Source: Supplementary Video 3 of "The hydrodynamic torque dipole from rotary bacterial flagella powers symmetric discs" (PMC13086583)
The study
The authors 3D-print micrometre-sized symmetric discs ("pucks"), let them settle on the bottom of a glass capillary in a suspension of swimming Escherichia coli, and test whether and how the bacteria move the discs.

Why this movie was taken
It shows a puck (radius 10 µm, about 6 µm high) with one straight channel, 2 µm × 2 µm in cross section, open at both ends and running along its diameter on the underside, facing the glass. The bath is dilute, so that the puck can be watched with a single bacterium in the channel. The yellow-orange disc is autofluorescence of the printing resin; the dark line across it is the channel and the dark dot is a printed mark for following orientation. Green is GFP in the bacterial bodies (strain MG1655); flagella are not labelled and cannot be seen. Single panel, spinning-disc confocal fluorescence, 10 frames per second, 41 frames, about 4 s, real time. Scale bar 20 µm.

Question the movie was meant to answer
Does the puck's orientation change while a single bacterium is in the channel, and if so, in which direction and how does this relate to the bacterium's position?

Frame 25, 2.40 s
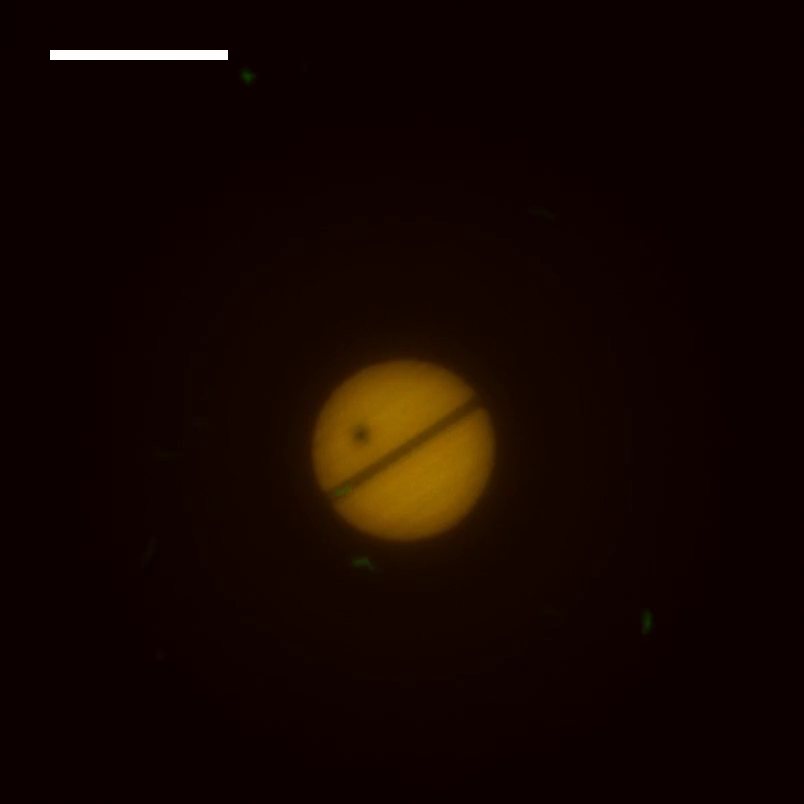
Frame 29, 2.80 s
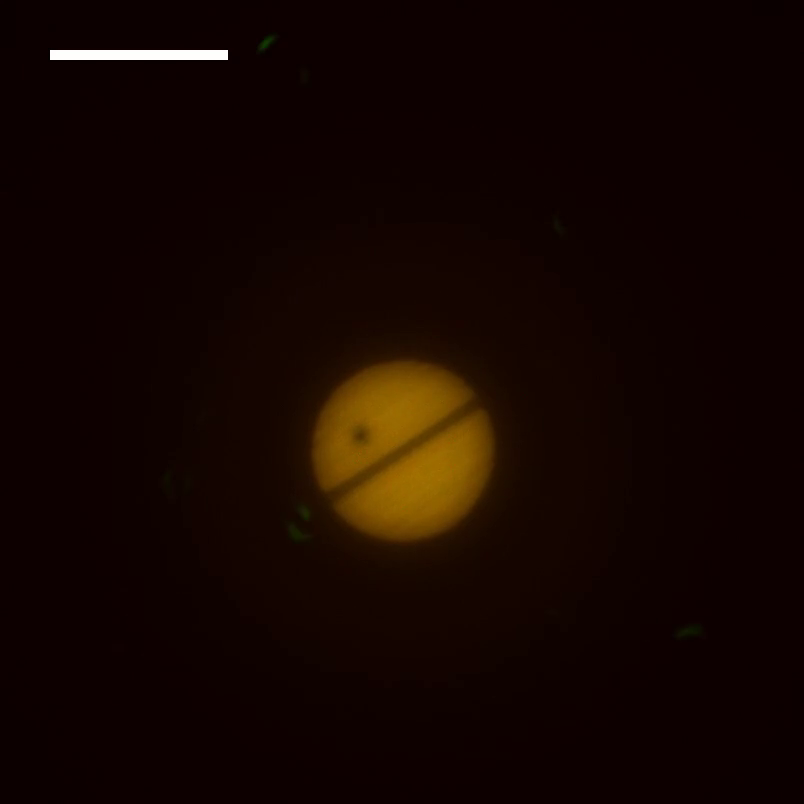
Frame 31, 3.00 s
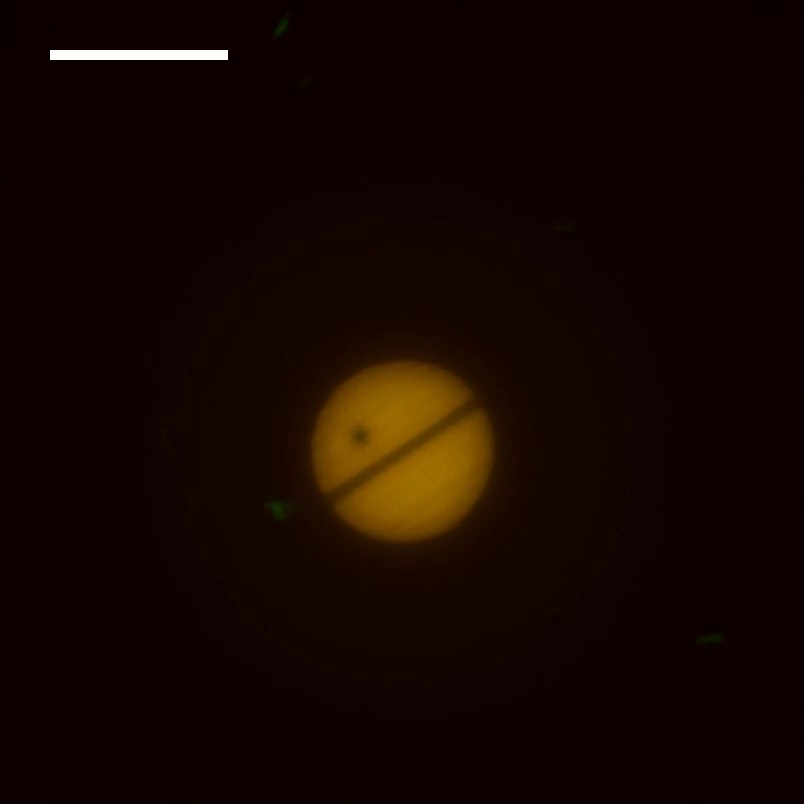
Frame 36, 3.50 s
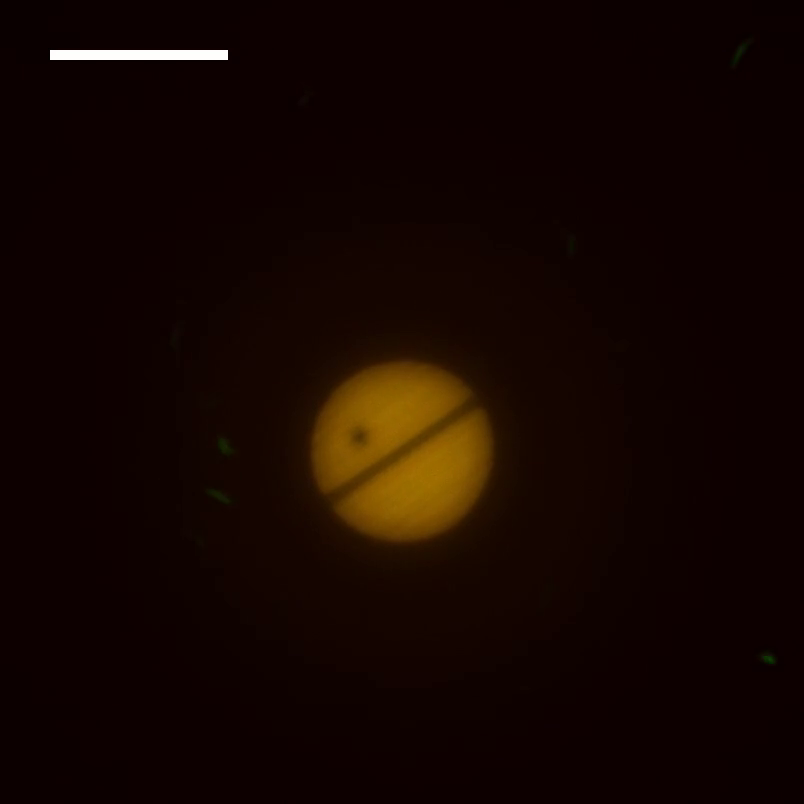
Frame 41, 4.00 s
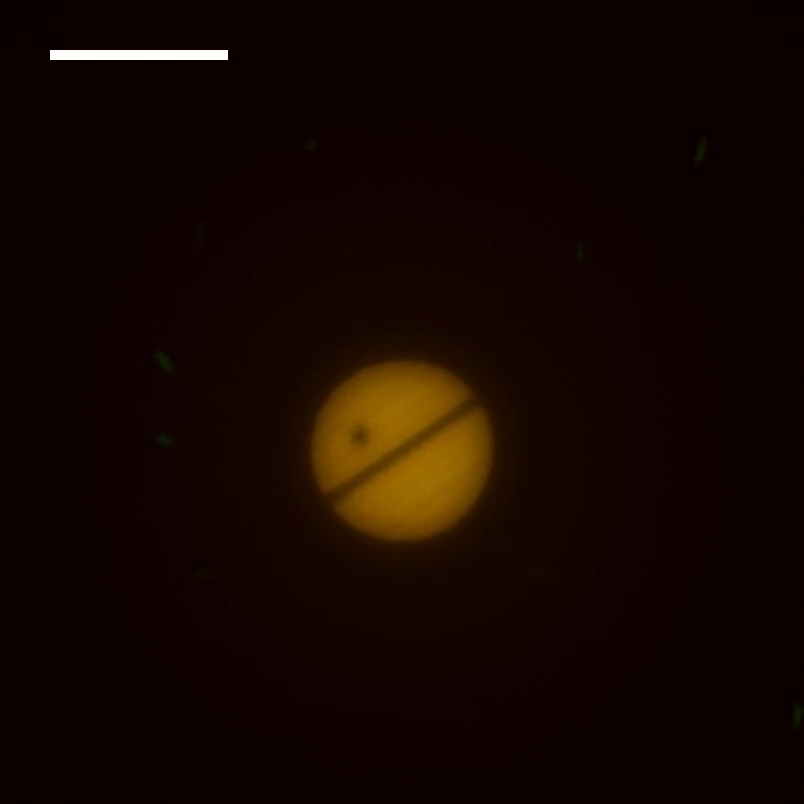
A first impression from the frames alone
The puck turns back by about 1.1° once the body is outside. Frames: the puck loses about 40% of its clockwise turn between about 2.8 and 3.3 s, starting shortly after the body leaves the rim, and then stops. Inference: the unlabelled bundle may still lie under the exit half, where it would drag the roof without the body's opposing share, giving an opposite torque. If so, a single passage gives less net turn than steady occupancy, and closed chambers that retain the cell would be more effective rotors. A second cell beside the mouth is a serious alternative.

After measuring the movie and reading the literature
Disc turns partly back as bacterium leaves
In one crossing, a tiny printed disc that turned clockwise while a bacterium swam through a tunnel beneath it turned about 40% of the way back as the bacterium left, an effect the source paper already describes, plots and attributes to the spinning flagella still being under the disc.

What cannot be tested comes first. This movie holds one exit, with a second cell near the mouth and unlabelled flagella. None of the other movies supplied shows an open channel. The cause therefore cannot be established from the pixels.

What is seen is clear. In 1 of 1 exits the puck turns clockwise by about 2.6-2.7 degrees and then turns back by 1.0-1.15 degrees, starting at 2.84 s and ending at 3.22 s. Four estimators agree, and freezing, splicing and tilt are excluded. The loss is 40% of the whole turn, or 52% if counted from when the body enters, because part of the clockwise turn came earlier.

The cell's centre crosses the rim at frame 26-27 and is 3 um outside when the main back-turn begins. It ends when a 6.5 um bundle, the length quoted in the paper, would be about clear, although the two cells merge and cannot be told apart afterwards. This fits the reader's idea that the bundle, still under the exit half, drags the roof the other way.

Several measurements weigh against a firm reading. The reversal is later than the published 13-16 um. A small back-step occurs while the body is still leaving. Thermal motion gives such a swing about 1% of the time at this moment and about 18% somewhere in the movie. In a much denser bath, a channel-free puck makes such steps in 4.8% of intervals. In tall channels the paper's own recovery is weak. The neighbour is less likely to be responsible: it was nearest the rim while the puck was still turning clockwise, and it was receding during the back-turn.

The source paper supplies what the movie lacks. Its caption for this movie states the reversal. All 4 curves in Fig. 2c and both in Supplementary Fig. 6, with cells swimming in opposite directions, show it. The text gives the same cause, with only the flagellar torque acting once the body is out. The reader's extension to closed chambers is Fig. 4, and Video 2 turns 820 degrees clockwise with one negligible backward step. The paper did not image flagella either, so the mechanism rests on a model with one fitted parameter.

The nearest other paper opened, PMC7214458, describes body-then-bundle exit for swimming speed in a fixed tunnel. What remains is one late reversal, which may lie within the paper's spread. The observation is right, the interpretation is the authors' own, and the novelty is low.

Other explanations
(1) Neighbour cell at the mouth, about 9% as main cause, possibly a contributor. For: 5.2 um from the mouth in frames 28-29, merging with the exiting cell in frames 30-31, exactly when the back-turn runs. Against: nearest to the rim (3.4-3.6 um) in frames 24-26 while the puck was still turning clockwise; it recedes from 5 to 8 um during the back-turn; it circles clockwise and rim collisions are reported to turn pucks clockwise. Not excluded, as there is no neighbour-free exit.
(2) Thermal fluctuation, about 7%: see the 0.9% and 18% figures.
(3) Contact or swing of the exiting body at the rim, about 4%. For: the body swings sharply in frames 28-30 and the puck shifts about 0.1 um along the exit direction in frames 29-33. Against: the body is already 2-3 um outside the rim.
(4) Tracking, tilt or codec artefact, under 1%: four estimators agree and the radius is constant.

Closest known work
PMC13086583 (opened, the source): same observation and same mechanism. Left over: only that this one crossing reverses later and recovers 40-52%, against roughly 70-100% by eye in the 4 curves of Fig. 2c. PMC7214458 (opened by passages): E. coli leaving a microtunnel changes speed as first the body and then the bundle clears the exit; same staging, but about thrust in a fixed tunnel. PMC5493761 (opened by passages): rotors driven by cells in tilted chambers with bundles outside, where radial chambers would give zero torque; a different mechanism. Nothing of substance is left as new.

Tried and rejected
Frozen or spliced frames: rejected, background moves in every frame. Tilt or focus: rejected, constant radius. Bias from the bright cell: rejected, line fit and registration agree to about 0.2 deg and the cell is outside during the back-turn. Video 1 as a chance baseline: 4.8% of intervals between kept frames show a counterclockwise step beyond 1.15 deg. This counts against reading any single back-turn as proof, but the bath is 20 times denser and the interval (about 0.8 s if 25 fps, unchecked) differs, so it is not a rate for this movie. Cell identity after the merge in frames 30-32: could not be resolved, so bundle-clearance timing is approximate. First kymograph script failed, rerun in a check. Clockwise steps before entry (frames 5-8) are real but outside this finding; they mean the clockwise turn is not all from the channel, hence the 40% and 52% figures.

